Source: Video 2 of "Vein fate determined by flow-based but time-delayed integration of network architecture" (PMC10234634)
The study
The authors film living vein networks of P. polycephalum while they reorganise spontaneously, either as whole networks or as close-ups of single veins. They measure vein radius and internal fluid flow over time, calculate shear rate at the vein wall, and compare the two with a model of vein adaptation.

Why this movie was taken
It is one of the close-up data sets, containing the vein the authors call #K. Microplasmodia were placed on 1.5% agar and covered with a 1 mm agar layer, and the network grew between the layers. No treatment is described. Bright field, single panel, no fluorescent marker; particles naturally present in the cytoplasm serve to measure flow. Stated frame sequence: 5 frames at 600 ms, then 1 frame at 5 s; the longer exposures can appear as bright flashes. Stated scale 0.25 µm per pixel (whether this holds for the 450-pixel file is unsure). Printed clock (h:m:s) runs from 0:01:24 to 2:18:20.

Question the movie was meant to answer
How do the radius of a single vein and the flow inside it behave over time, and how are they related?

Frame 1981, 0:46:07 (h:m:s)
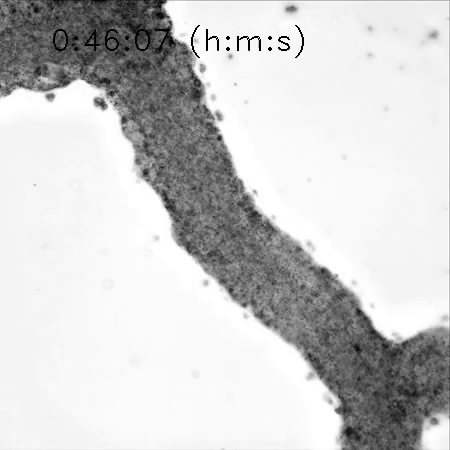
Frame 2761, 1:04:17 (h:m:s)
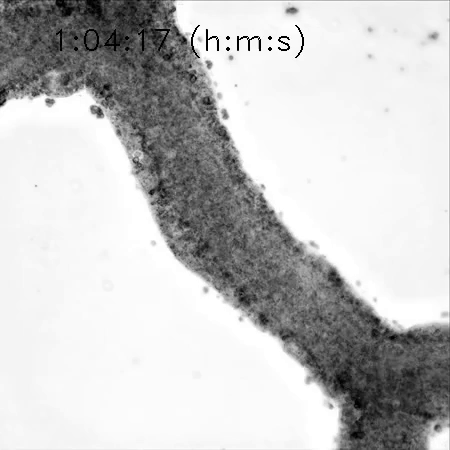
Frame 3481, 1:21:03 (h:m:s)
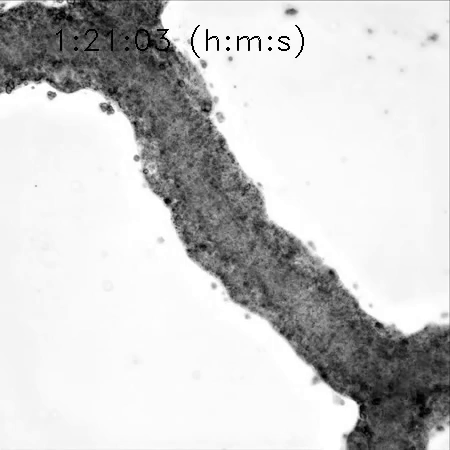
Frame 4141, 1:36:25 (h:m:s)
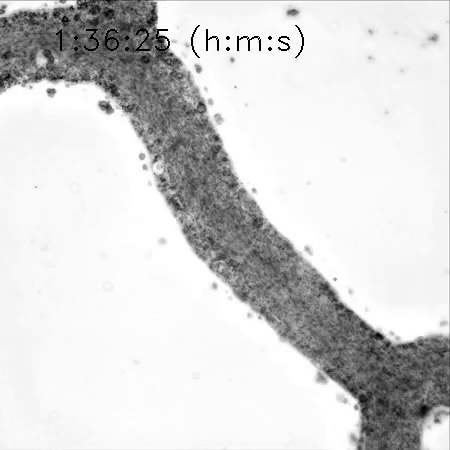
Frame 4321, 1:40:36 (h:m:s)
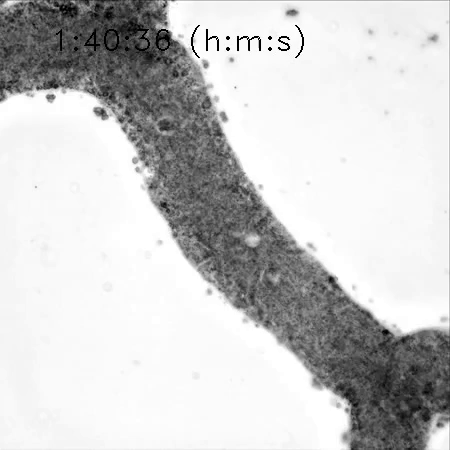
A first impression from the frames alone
Vacuole with a turning dark body stays in the wall for about an hour, then is lost within seconds. Seen: a clear space with a dark body stays at one place in the arm's wall from about 0:34. Its contents lie on different sides at 0:36:30, 1:11:42 and 1:27:31, and it looks like a full dark ring at 1:15:38. At 1:36:25 it lies deeper, and by about 1:36:40 it is gone. Established: Physarum takes food into vacuoles, and gelled ectoplasm can hold bodies that streaming endoplasm would carry away. Inference: this is a food vacuole or an engulfed organism held by gel until local liquefaction or shear frees it. Passive turning by pumping would make it a natural probe of wall shear; turning independent of pumping would suggest live prey. The release falls at a slow minimum of vein width, so gel loosening and shrinkage may be linked.

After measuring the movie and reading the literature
Trapped vacuole turns in slime-mold wall, then vanishes
In one slime-mold vein, a single clear bubble holding a bent dark body sat in the wall for about an hour, turned slowly without any detectable tie to the vein's pumping, and then disappeared between two frames; why it left is untested.

Three tests that the causal story needs could not be run: a dye or through-focus series to identify the body, full-rate frames of its exit, and more than one loss event. What follows is one inclusion in one movie.

The first reader saw something real. A clear rounded space with a dark body lies in the wall of the upper arm. Its contrast is about twice that of other tissue, though at its faintest it is barely above it; drift and global focus do not explain it. The body is a curved rod from the side and at times a dark disc with a bright rim, as a bent plate or thick curved body turning in space would look.

A similar, more drawn-out body is there from 0:17:39, about 16 minutes before the reported start, but it fades, and I cannot show it is the same one.

The turning is slow. Orientation could be read in 163 of 273 frames; the median step is 9 degrees per 14 seconds, and 5 of 7 readable runs swing by more than 50 degrees, some reversing. Vein width repeats after about 70 seconds, the body's appearance does not, and turning shows no dependence on pumping phase. Its position, however, partly follows the wall (r=0.31), so it is not free of pumping. I find no locking of angle; faster or very small rocking is untested. This argues against the proposed simple probe of oscillating shear, and does not show life.

The body is gone between 1:36:25 and 1:36:36. By eye it first shifts inward; the tracker does not confirm a steady move. Cytoplasmic texture at the site was poorly conserved for about a minute around the loss, then recovered. That fits local loosening, but only three frame pairs are free of the body, flanking wall dipped as well, and similar dips occur at other times. The slow width minimum is close in time, yet the body stayed through three others. Cause is therefore inferred, at about 0.4.

Rings and clear vacuoles pass soon after; whether one is this body cannot be told.

No comparable object was seen in 0 of 5 other close-ups, a weak negative. The passages and figures I opened do not mention it; Fig. 2 and Appendix 2 figs 1, 3 and 4 stay unopened. The nearest paper opened describes exchange between flowing and stationary cytoplasm. I regard this as a single case of known behaviour.

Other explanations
(a) Several inclusions at one site: tracked smoothly 1421-4141 where visible, but faint spells and the 761-1331 episode leave room; about 0.2 for at least one swap.
(b) All turning from focus change: global focus steady and the rod sweeps in the image plane; rod-to-disc changes may still mix turning and depth. About 0.05.
(c) Pumping-driven rocking: width autocorrelation is 0.60 at lag 5 (positive control); appearance falls 0.838, 0.703, 0.635, 0.603, 0.582, 0.561 with no peak; mean turning in four pumping-phase bins -3.2, 3.1, 2.8, -1.6 degrees, SE 2.9. Against: body position is partly wall-coupled (r=0.31), and its depth has a weak repeat (0.24) at lag 10, about two pumping periods. So locking of angle was not detected; small or faster rocking is not excluded. About 0.1.
(d) Living content moving by itself: not tested; slow gel creep does the same. About 0.05.
(e) Still there but out of focus after 4151: it has faded and returned before; no return in frames viewed to 4411, later frames only sparsely seen. About 0.2.
(f) Coincidence with the width minimum: 1 loss at 1 of 4 minima during the stay; chance is a fair explanation.
(g) Rings and clear vacuoles pass in 4181-4411, dark-cored at 4211, 4291 and 4321: same body or others, cannot be told.

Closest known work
Nearest opened: PMC6478327 (passages only), Physarum mesoplasmodia with flowing endoplasm in stationary ectoplasm, no membrane between them, and exchange between both. Same: the gel/sol setting in which a body could be held and freed. Left as new: only one example of a large wall-held vacuole with slowly turning content. PMC10234634 (opened): same movie, inclusion not reported in what I read. PMC11677963 (abstract only): plasmodia phagocytose bacteria, fungi and organic matter. Seven searches found no direct precedent, but older Physarum microscopy is poorly covered; food vacuoles and sol-gel exchange are established knowledge.

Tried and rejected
Pumping-locked turning (no peak at the pumping lag). Angles from thresholded dark regions, too noisy; replaced by structure tensor. Slow width minimum as a sufficient trigger (3 other minima without loss). Automated census of free inclusions: one version found five, mostly bright vacuoles, another picked dark wall clumps and missed visible rings, so its negatives do not count. Full frame rate not available.

